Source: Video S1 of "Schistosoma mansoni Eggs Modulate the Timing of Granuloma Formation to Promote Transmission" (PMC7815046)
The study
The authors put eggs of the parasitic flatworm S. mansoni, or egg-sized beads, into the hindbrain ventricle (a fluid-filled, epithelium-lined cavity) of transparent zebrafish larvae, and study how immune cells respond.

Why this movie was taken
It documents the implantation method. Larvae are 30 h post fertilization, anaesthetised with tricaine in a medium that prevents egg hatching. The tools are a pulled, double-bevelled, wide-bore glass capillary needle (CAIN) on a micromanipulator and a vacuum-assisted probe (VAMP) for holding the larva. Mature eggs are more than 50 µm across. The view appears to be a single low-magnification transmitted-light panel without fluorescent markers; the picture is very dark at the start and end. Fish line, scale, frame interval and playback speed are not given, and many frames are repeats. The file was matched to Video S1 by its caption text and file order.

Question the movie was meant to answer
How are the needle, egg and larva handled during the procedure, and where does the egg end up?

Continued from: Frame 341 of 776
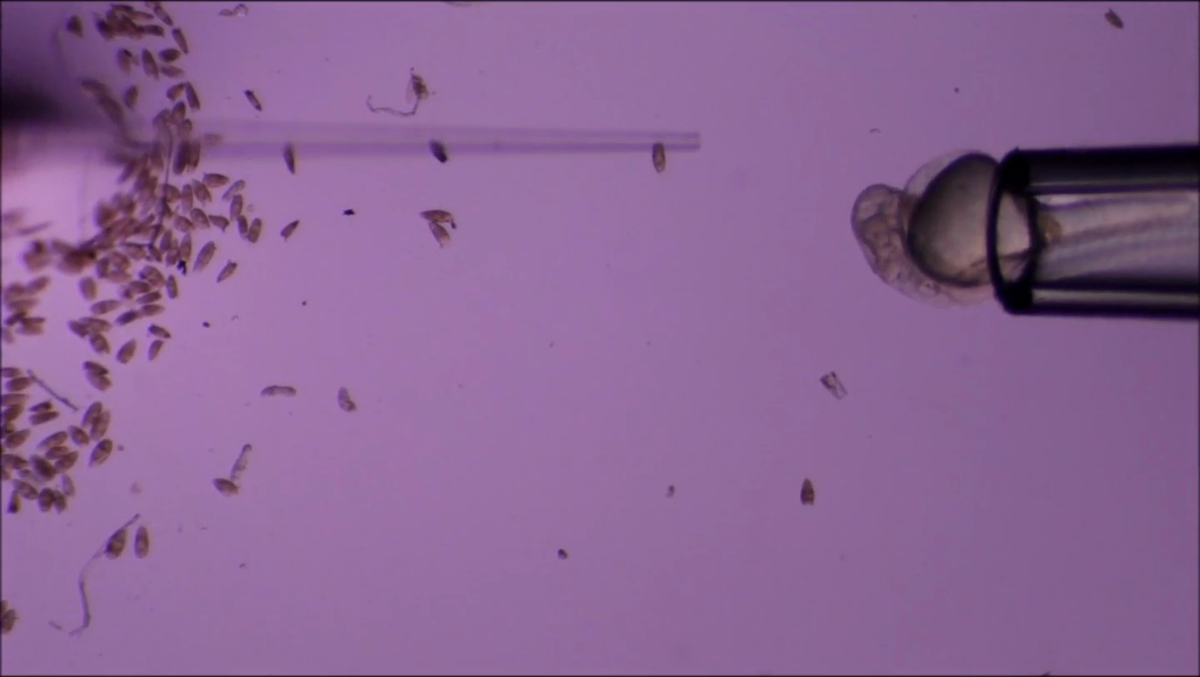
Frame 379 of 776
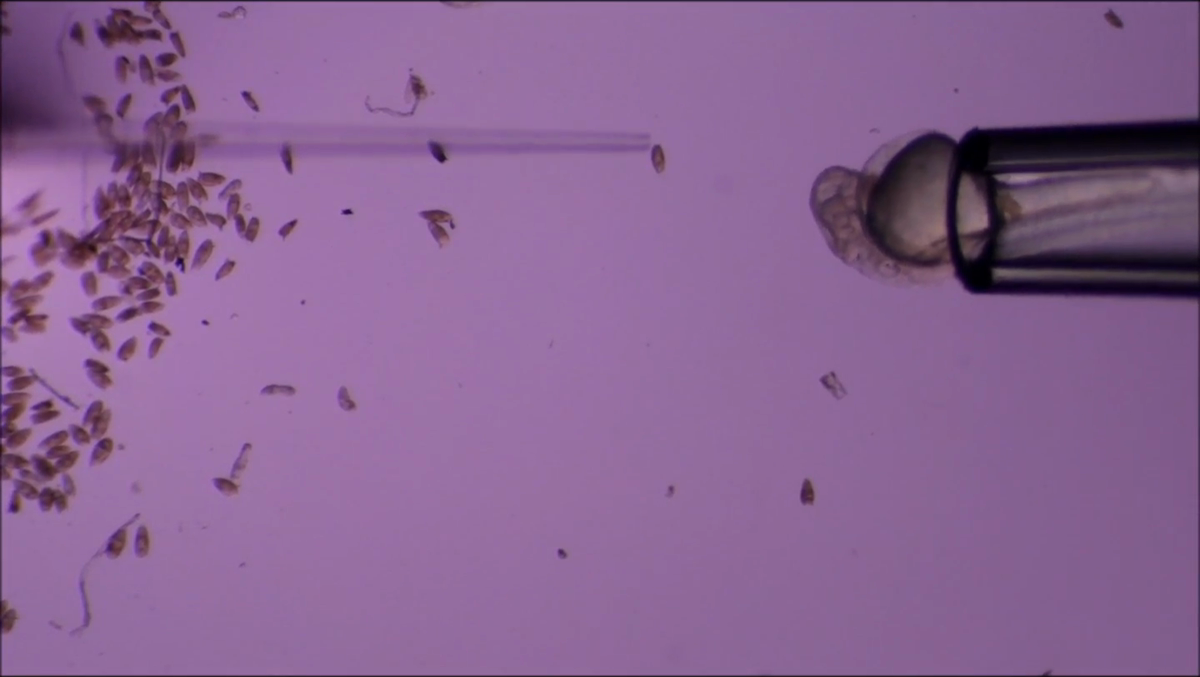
The egg is being lined up for loading but is still outside the needle. The capillary draws back by about two egg lengths, clearing the egg, then edges forward until its mouth lies against or just short of it. The egg neither follows nor turns, so it was not in the bore or stuck to the glass. It now lies crosswise to the opening. *S. mansoni* eggs are elongated, about 140 by 60 µm, with a rigid shell and a lateral spine, so this one probably has to swing end-on to fit a bore close to its own width. Its shell looks intact.

The larva is carried about one and a half egg lengths nearer and slightly toward the needle's line, with a brief pause and small reversal. Head, yolk and trunk now travel together with the VAMP, unlike the earlier pivoting, which strengthens the case that the needle had been lodged in the head. The brain keeps its rounded folds and no leak or twitch is visible, but the wound is not resolved.

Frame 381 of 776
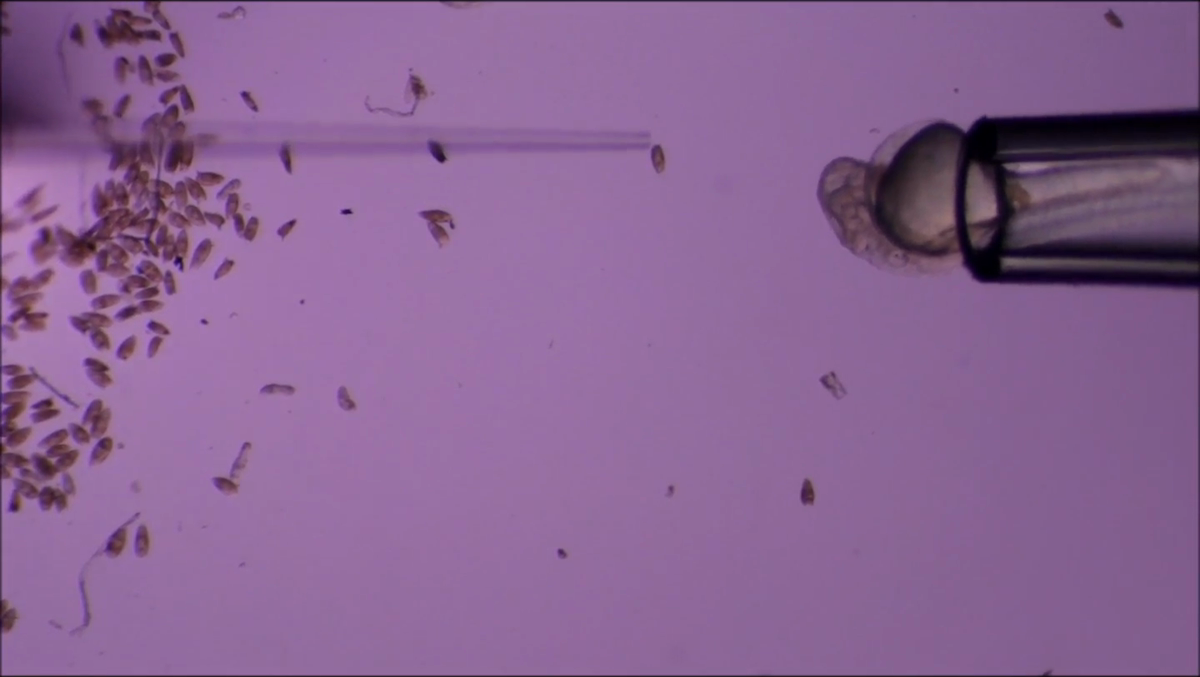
The egg has still not been taken up. It lies crosswise at the capillary mouth and neither turns, slides nor follows any flow, so either suction has not begun or it is too weak to shift a shelled egg resting on the dish. A slight difference in depth between bore and egg could also explain this. The neighbouring eggs are equally still, and none visibly opens.

Only the larva moves. After a brief pause, the VAMP carries it in one quick step about half an egg length, slightly back from the needle and sideways toward its line. Head, yolk and trunk follow almost as one, as expected for a body held by suction and free of the needle. The trunk keeps its passive curve without a twitch, consistent with continued anaesthesia, and the yolk shows no leak. The step is probably a small realignment of the head for a later approach; the presumed cut remains unresolved.

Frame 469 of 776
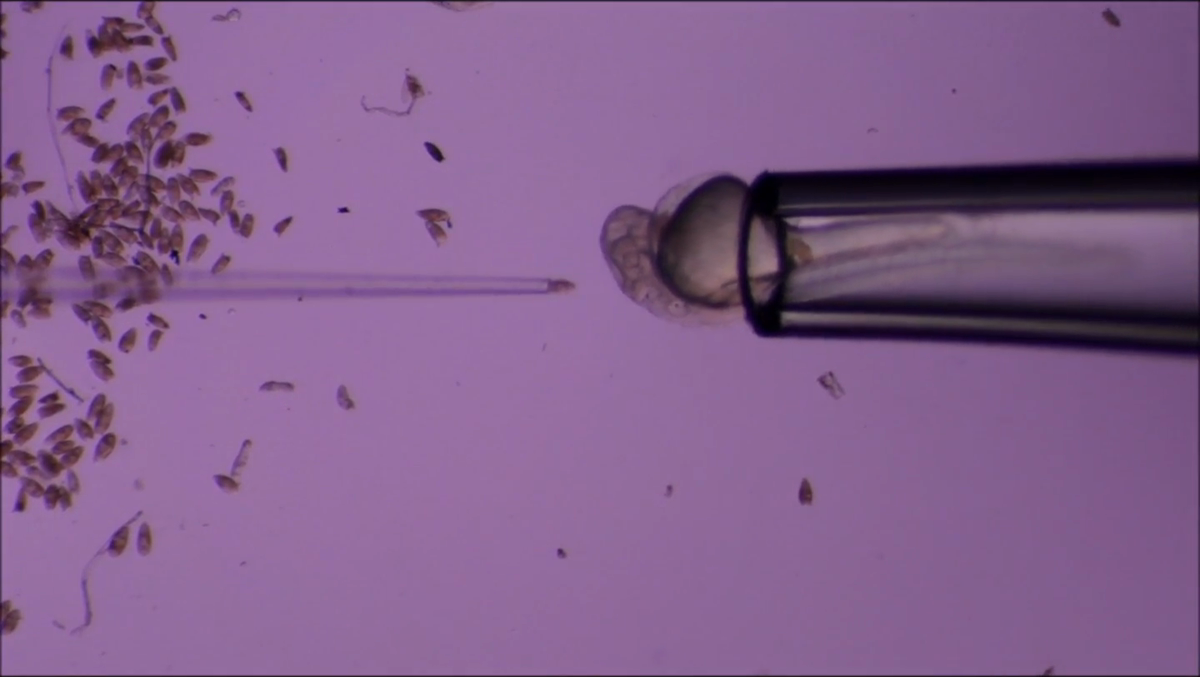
The needle has now captured the egg, turning it end-on as its elongated shape was expected to require. The glass first sharpens to the egg's focus, so it has probably been lowered to the egg's depth; then the egg swings from crosswise into line with the bore within a few frames and seats one end against the mouth. This fits gentle suction, although the suction itself is not visible. The egg then follows the capillary about five egg lengths sideways and three back, while its neighbours stay put. Nearly its whole length protrudes, so it is held at the mouth rather than taken inside, as expected of a rigid shell about as wide as the opening. No crushing or opening is visible. Whether the miracidium inside is alive cannot be judged.

The VAMP at first shifts the larva back and forth by one to two egg lengths, then brings it forward quickly by about seven, leaving a gap of about one egg length. The egg faces the curve of the brain, dorsal and forward of the probable otic vesicle, a plausible approach to the presumed opening. Head, yolk and trunk travel together without a twitch or visible leak. The egg has not yet entered the larva.

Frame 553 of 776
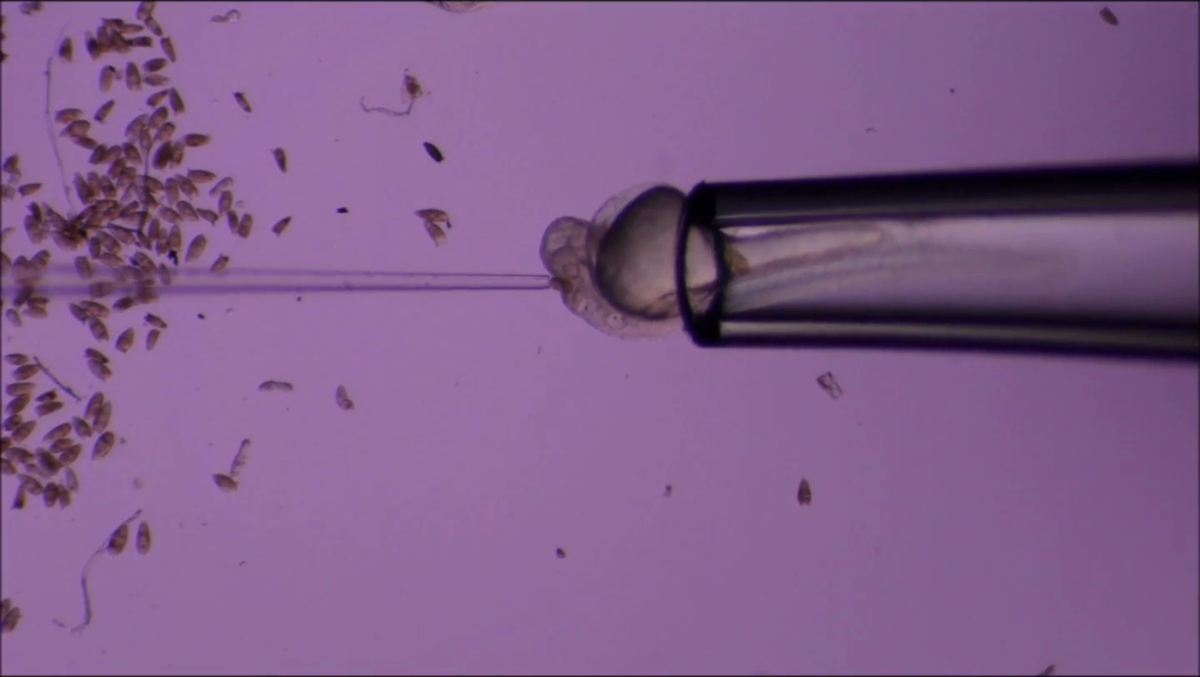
The egg is now being pushed into the larva's head, probably through the opening cut earlier. The needle stays almost fixed while the VAMP brings the larva forward in short steps separated by near-pauses, about two egg lengths in all. The egg first meets the curve of the brain while still protruding from the glass. After the last steps it lies within the head outline, with the needle mouth at the head margin.

The front of the head travels nearly as far as the VAMP, with little of the broad flattening seen during the first incision. Only a local notch is obvious at the contact, near the probable midbrain–hindbrain region. Low resistance would be expected from an existing opening, although an egg lying over, under or in a skin dent could look similar. Ventricle entry and release from the needle remain unproven.

No yolk leak or twitch is visible, so the larva still appears intact and anaesthetised.

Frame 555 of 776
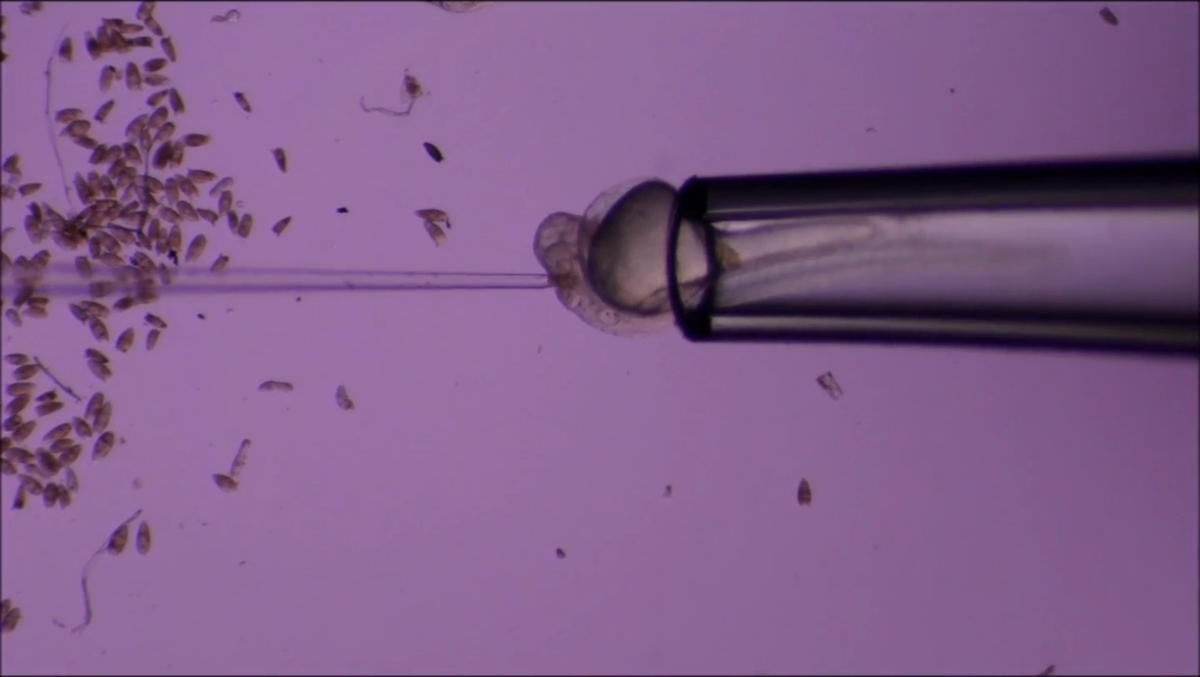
The larva's head is pushed slightly further onto the egg-bearing needle, which should seat the egg deeper if the tip is in the opening. The VAMP advances by about a third of an egg length and moves slightly sideways, while the needle stays almost fixed. Yolk and trunk travel with the tube, but the front of the head advances only about half to two-thirds as far, so the soft brain and the tissue against the yolk probably take up the rest as mild compression. Some turning of the head could look the same.

The brown body that is probably the egg remains within the head outline just ahead of the glass, near the midbrain–hindbrain region. It has not visibly separated from the needle, so neither release nor ventricle entry is shown. The local notch persists without broad flattening, still fitting an existing opening, although a skin dent is not excluded. The trunk keeps its curve without a twitch, and no yolk leak appears.

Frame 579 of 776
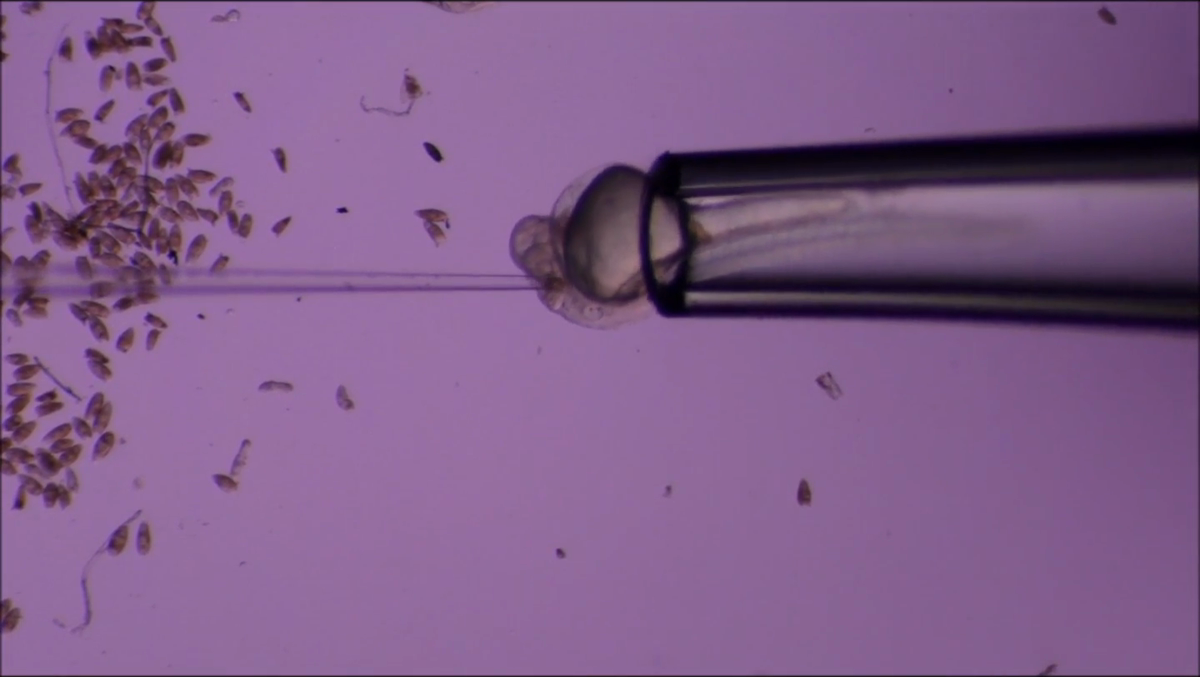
The larva pivots around the egg-bearing needle as its head is worked further onto the tip, which probably drives the egg deeper or re-aims it within the opening. After an initial near-pause, the VAMP advances by about one egg length and swings sideways by slightly less. Yolk and trunk follow the swing, but the head shows almost none of it; it slides forward along the shaft, covering a little more glass. As in the first incision, this supports a tip held in tissue, though pressing against the outside of the head is not excluded.

The probable egg shifts much less than the surrounding head, so it still seems tied to the needle rather than to the larva. That argues against release so far, and ventricle entry remains unresolved.

The forebrain bulges forward beside a deeper notch, consistent with soft brain bending around the contact. No yolk leak or twitch is visible, so the larva still appears anaesthetised.

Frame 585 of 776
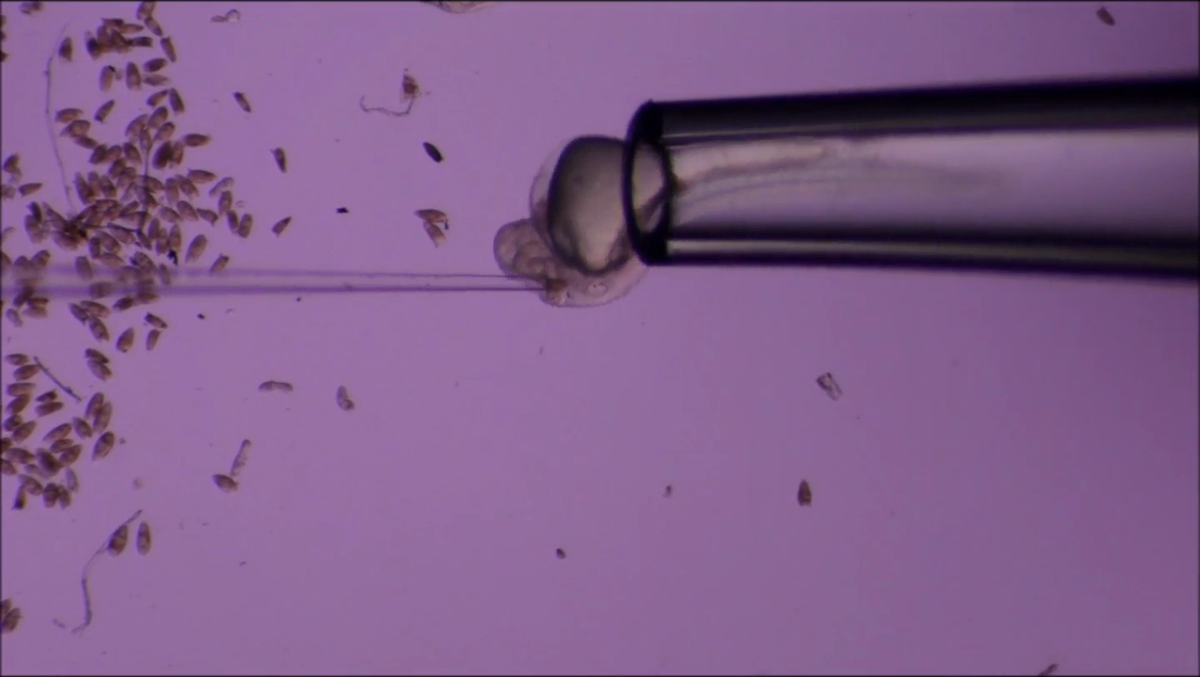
The larva's head remains held by the needle while the VAMP swings its body farther around it, which probably turns the opening to take the egg deeper. The tube mouth moves sideways by almost two egg lengths and forward by a little under one, in a progressive sweep rather than a single jump. The yolk follows for just over half of the sideways travel and the probable otic vesicle region for about half, while the forebrain slides forward along the shaft with almost no sideways shift. This graded movement fits soft tissue turning around a lodged tip and strengthens the earlier reading, though tissue merely hooked on the glass could behave similarly.

The probable egg stays at the nearly fixed needle mouth as the head advances past it, so it sits deeper relative to the forebrain but is still not visibly released. Ventricle entry remains unresolved. No yolk leak or twitch is visible.

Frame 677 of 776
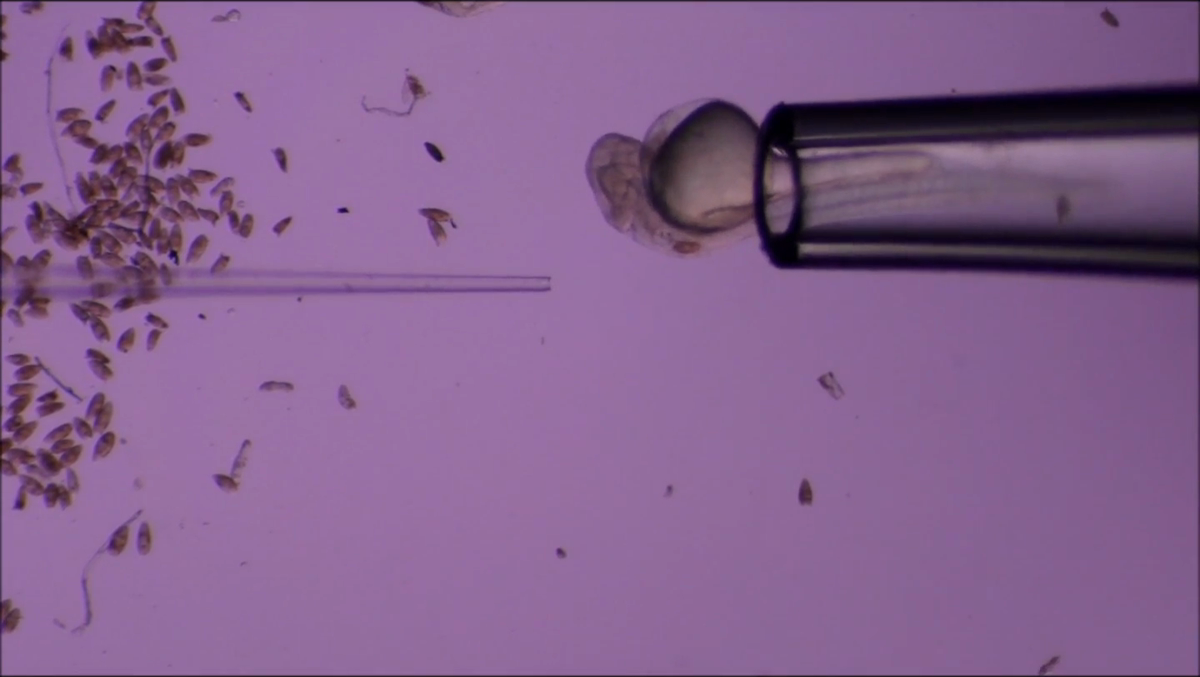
The egg has left the needle and now stays with the larva, so this implantation has probably succeeded. The VAMP advances about two and a half egg lengths in all, working the head along the nearly fixed glass. During its last abrupt step the head slides forward by more than an egg length and the egg comes to lie just beyond the needle mouth, with four to five egg lengths of glass overlapping the head. A small push of fluid probably helped expel it, but flow is not visible. The larva then pulls away quickly by six to seven egg lengths. The egg goes with it and keeps its place just behind the probable otic vesicle and inside the dorsal head margin, while the exposed bore is empty.

That place fits the hindbrain ventricle, whose fluid would let a rigid egg settle with less crushing of brain. Depth cannot be judged from one view, so lodging under the skin or in brain tissue is not excluded. The egg shows no obvious breakage, and the forebrain springs back to its rounded shape.

The trunk tilts across the tube during the push and realigns on withdrawal, probably passively. As it realigns, the dark body wedged beside the yolk is gone and a loose egg drifts down the tube, so the stray egg has probably come free; it is outside the larva. No yolk leak is visible, and the wound is unresolved.

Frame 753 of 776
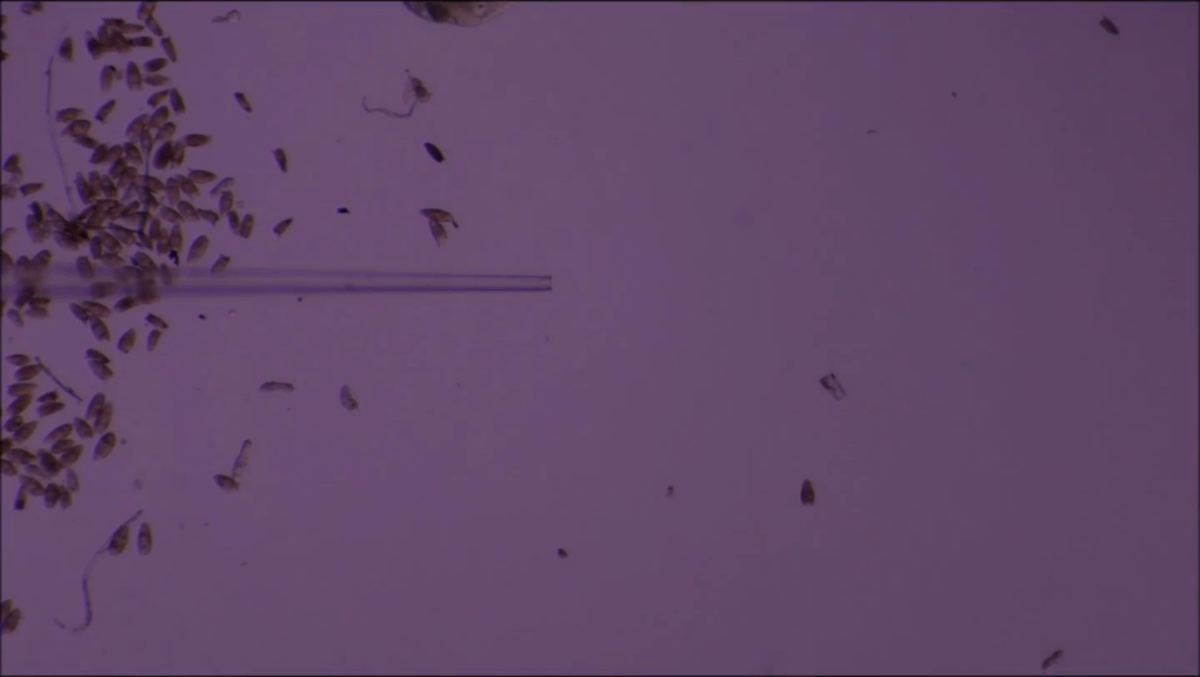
The larva leaves the field with the egg apparently still in its head, which strengthens the case for successful implantation. The VAMP first makes small back-and-forth shifts of up to about one egg length, and the egg keeps its place behind the probable otic vesicle, so it seems held by tissue rather than loosely stuck to the skin. The larva is then swept quickly sideways. The egg can still be made out inside the head margin during the first part of the sweep, then is lost in the blur; none is seen dropped along the path, and the needle stays put with an empty bore. The movie thus supports retention near the hindbrain ventricle without resolving its walls.

The head and yolk show no visible leak and the trunk no twitch up to departure. Wound closure and leukocyte recruitment, known from other work to take minutes to hours, are not seen. The loose stray egg travels inside the VAMP and leaves with the larva, but it is outside the animal. The remaining eggs stay still, with no visible hatching.

